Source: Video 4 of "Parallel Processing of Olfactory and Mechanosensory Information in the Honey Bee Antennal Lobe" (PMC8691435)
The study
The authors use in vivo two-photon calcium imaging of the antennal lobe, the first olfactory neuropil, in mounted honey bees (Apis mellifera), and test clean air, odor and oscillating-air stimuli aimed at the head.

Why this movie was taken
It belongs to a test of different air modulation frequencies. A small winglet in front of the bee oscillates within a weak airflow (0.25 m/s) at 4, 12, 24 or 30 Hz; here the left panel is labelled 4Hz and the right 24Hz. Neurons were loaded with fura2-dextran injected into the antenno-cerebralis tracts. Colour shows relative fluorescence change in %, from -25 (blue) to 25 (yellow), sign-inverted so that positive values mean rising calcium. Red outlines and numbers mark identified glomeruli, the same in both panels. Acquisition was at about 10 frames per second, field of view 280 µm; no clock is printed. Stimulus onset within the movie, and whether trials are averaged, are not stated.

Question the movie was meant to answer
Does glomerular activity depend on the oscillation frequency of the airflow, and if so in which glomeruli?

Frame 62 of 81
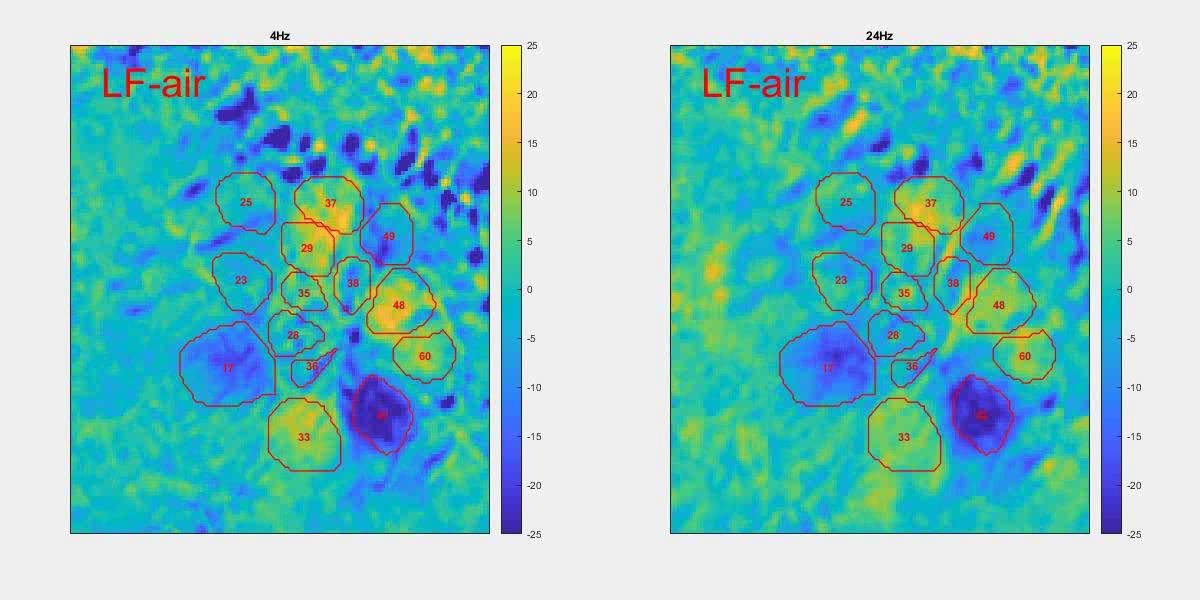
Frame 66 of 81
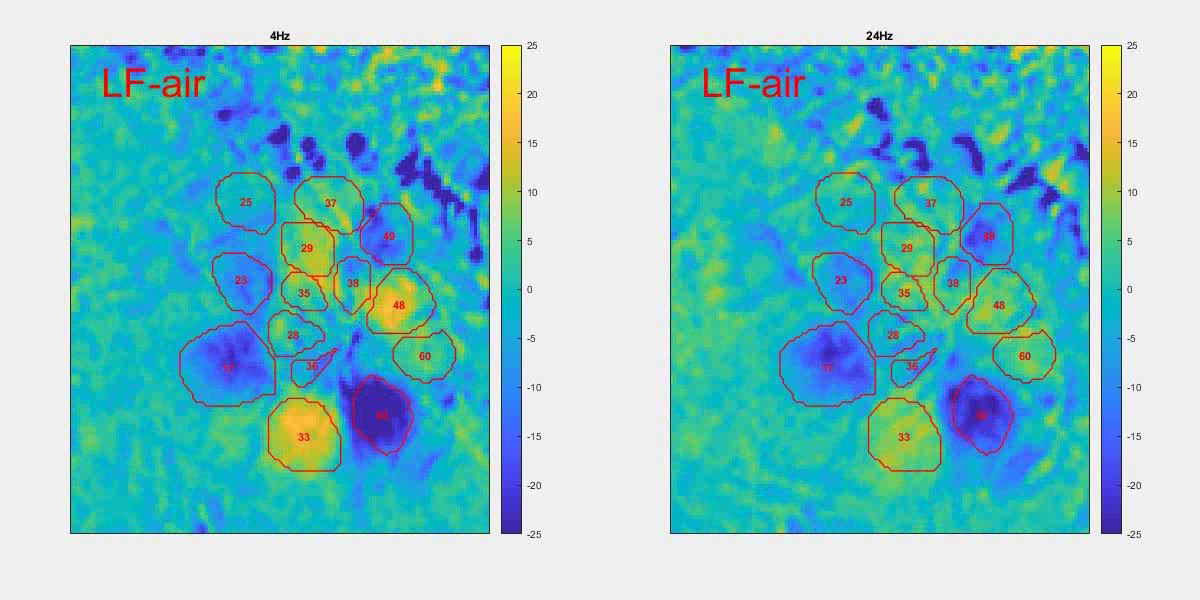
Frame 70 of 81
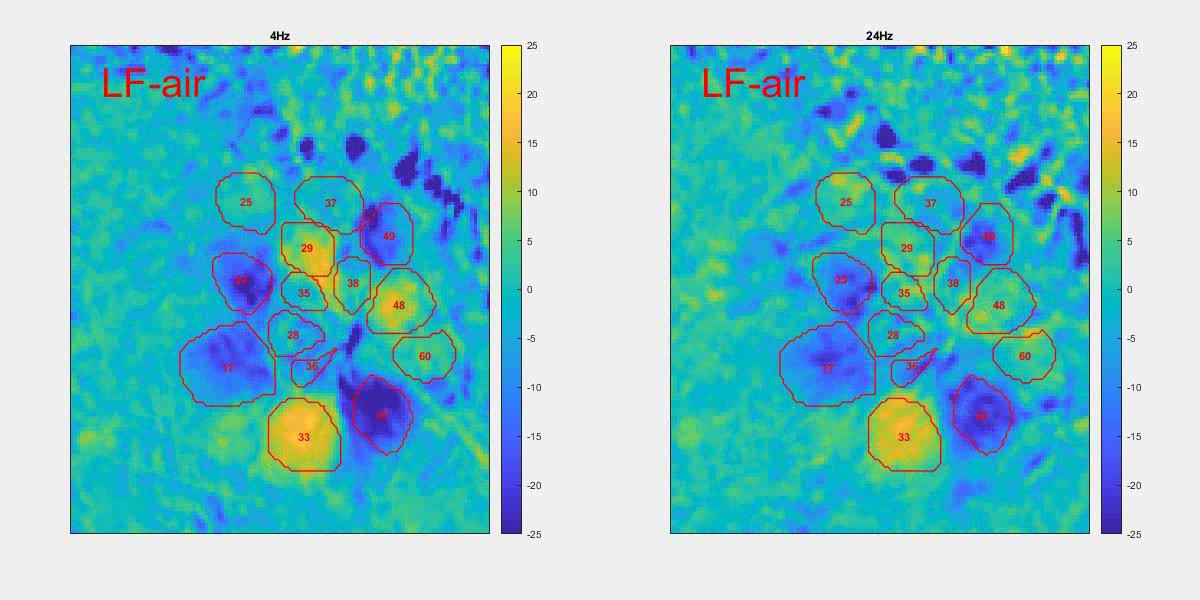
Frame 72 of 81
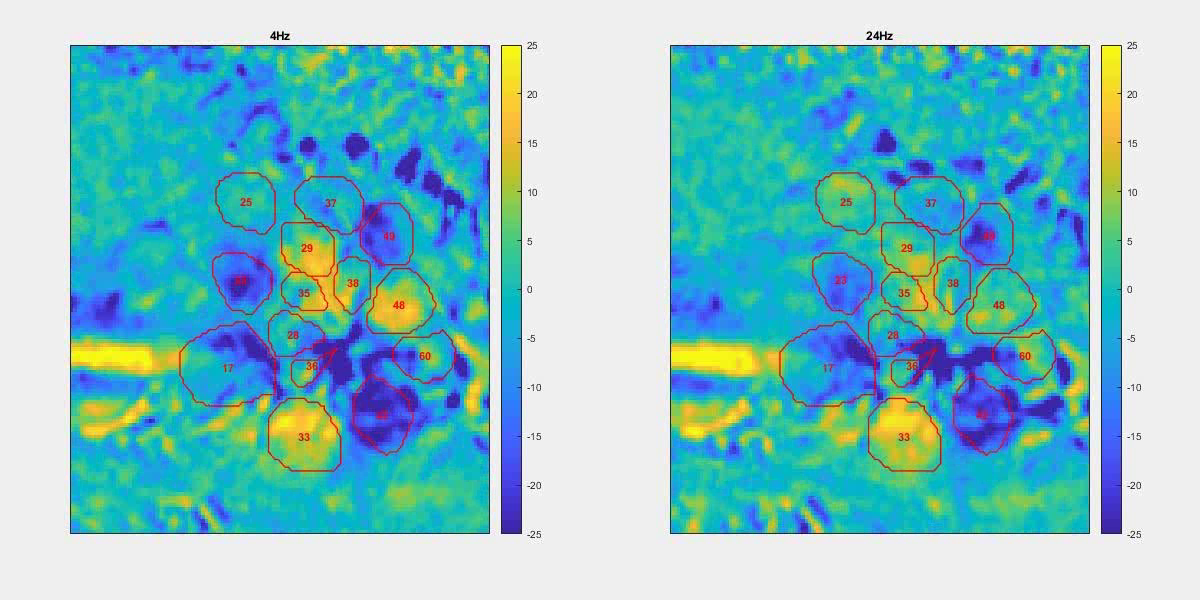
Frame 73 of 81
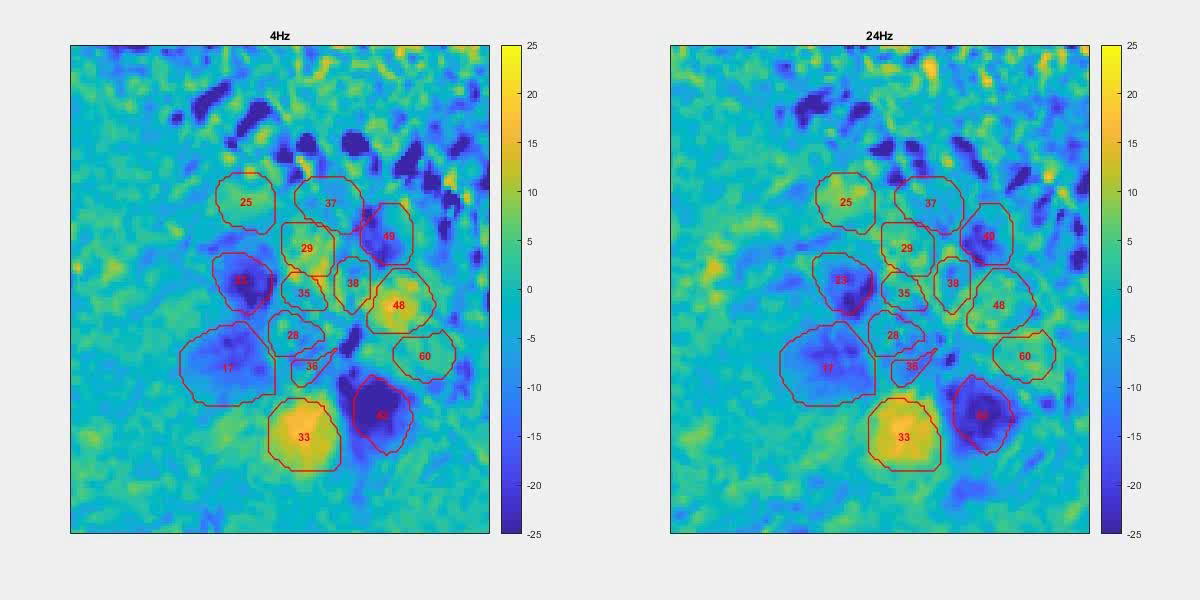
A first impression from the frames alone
Glomerulus 33 overshoots after oscillation, and at 4 Hz the overshoot starts before 23 and 37 reverse. Seen: 33 climbs to about 12-13% in both conditions late in the trial, above its earlier steady-air level. At 4 Hz it has already doubled by frame 62 and is strongly raised at frame 65, when 37 is still raised and 23 still near rest. At 24 Hz it rises only around frames 66-70. The notes give about 7% for air alone (Video 1). Inference: the overshoot looks like a post-oscillation rebound, but the 4 Hz order is hard to explain as release from inhibition tied to the 37/60 response. Glomerulus 33 may have its own off-sensitive input, or may follow winglet slowing differently.

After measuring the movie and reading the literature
Glomerulus 33 rises when air oscillation stops
In one bee, a smell-centre unit that signals steady air (glomerulus 33) rises when an oscillating winglet stops but weak air keeps flowing, as the neighbouring units return to their steady-air pattern; why 33 goes as high as it does is not settled.

What cannot be tested comes first: there is no winglet trace, no single trial, no second 4 Hz recording and no inhibition block, so cause and trial-level order stay open. Everything below is from one apparent bee.

Glomerulus 33 responds to steady air and grades with its speed, about 8% in weak and 18% in strong air. After the winglet stops and weak air continues, 33 climbs to 13-15% in 3 of 3 recordings (4 Hz, 24 Hz, and LF+Wag of Video 3), against 8.2% in weak air alone. The rise fills the glomerulus and precedes the frame-72 artefact. It does not occur with oscillation alone, strong air plus oscillation, or air alone.

Overshoot above the same recording's earlier air level is clear in 2 of 3, and marginal at 24 Hz, where 33 had reached about 13% before, dipped to 5% at the end of oscillation and returned to 13-14%. The early order claimed for 4 Hz holds in 1 of 3. There a 4% creep precedes 23 and 37 (onset 59.0 against 63.5 and 64.0) and exceeds ordinary drift, but the main step coincides with the fall of 23, and a two-part rise is not preferred to one ramp. Weak air alone also shows a small bump at these frames.

The best account is a switch of the whole population back towards its steady-air pattern: the late pattern correlates 0.93-0.96 with late weak air in 3 of 3. This is seen; its cause is not. It does not by itself explain why 33 exceeds its weak-air level by 6-7% in 3 of 3, and strong-air patterns correlate nearly as well. I considered that slow oscillation suppresses 33, but 33 is not clearly below its own pre-waggle mean in any of 3, and the matching dip at oscillation onset is present in only 1 of 2 recordings at 24 Hz. Rebound from inhibition and an altered winglet resting angle remain live. The lack of rebound with oscillation alone is poor evidence, because that stimulus excites 33.

The paper plots the same dip and peak for weak air plus waggle (Supplementary Figure 5), faintly in the seven-bee map, without comment; its frequency test is plotted for glomerulus 43 only. Offset responses to air are described in a bee antennal-lobe model (PMC13596557) and after odour in bee projection neurons (PMC11377060). What is left as new is the 4 Hz trace of 33, a single averaged example. The authors' existing trials and encoder record could settle it.

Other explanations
1. Post-inhibitory rebound or off-response in 33 (about 25%). For: 9-10% above own pre-waggle level in 2 of 3; off responses are known in bee antennal lobe. Against: only +2.4% at 24 Hz. Its absence with Wag alone is weak evidence, since Wag alone excites 33 (5.5%) and leaves nothing to rebound from; HF+Wag may be near ceiling. GABA block not tested.
2. Changed winglet park angle or stronger local air after oscillation (about 20%). For: 33 grades with air speed (LF 8%, HF 18%), winglet about 15 mm from the head; 23 and 33 both enlarge at 4 Hz. Against: 37 should rise towards its HF +11% but is -1.6, -1.1 and +1.0%. No winglet trace.
3. Separate early input to 33 at 4 Hz (about 5%). For: creep of 4.2% against null SD 1.0. Against: 1 recording, 0 of 2 others, BIC no gain, main step synchronous with 23.
4. Movement or display artefact (about 5%). For: tissue-shift bands and soma-band changes; weak reddening at 29/35 with the creep; left background patch rises to 5-8% during oscillation at 24 Hz and LF+Wag. Against: that patch is flat at 4 Hz, 33 changes uniformly and stays in its outline, no repeated frames, 33 below the 25% limit.

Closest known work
PMC8691435 (source, opened): plots the dip and late peak of 33 for LF+Wag; does not discuss it or show 33 at 4 Hz.
Nearest other paper opened: PMC13596557 (passages; preprint), honey bee antennal-lobe model with offset and biphasic mechanosensory responses from slow inhibition. Same: off responses to air. Different: they follow the end of air, not the end of oscillation while air continues.
PMC11377060 (passages): bee projection neurons with post-odour excitation after inhibition; same cells, odour stimulus.
Abstract openings only: PMC5457525 (ON/OFF ensembles to odours), PMC10102049 (cockroach ON/OFF neurons), PMC9667105 and PMC8529024 (wind speed and antennal lobe).
Left as new: only the trace of 33 at 4 Hz, and its weak early creep.

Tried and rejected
Automatic outline segmentation failed; fixed discs inside outlines were used. Creep as an edge shift of 33 against 42: rejected, all parts of 33 rise. High-air-speed pattern v LF pattern: LF slightly better, but HF r is 0.91-0.95, so not decisive. Two-part v one-ramp fit at 4 Hz: no BIC gain; the same test detects the dip-then-rise at 24 Hz (39.8 to -26.0) and LF+Wag (33.0 to -4.7), but it also prefers two parts in LF air alone (0.4 to -8.8), where 33 makes a small bump near frames 56-61, so small early rises of about 2% occur without oscillation. Low-speed suppression as the full explanation: weakened, since 33 is not clearly below its pre-waggle mean in any of 3 recordings and the on dip is present in 1 of 2. Repeated frames: none.

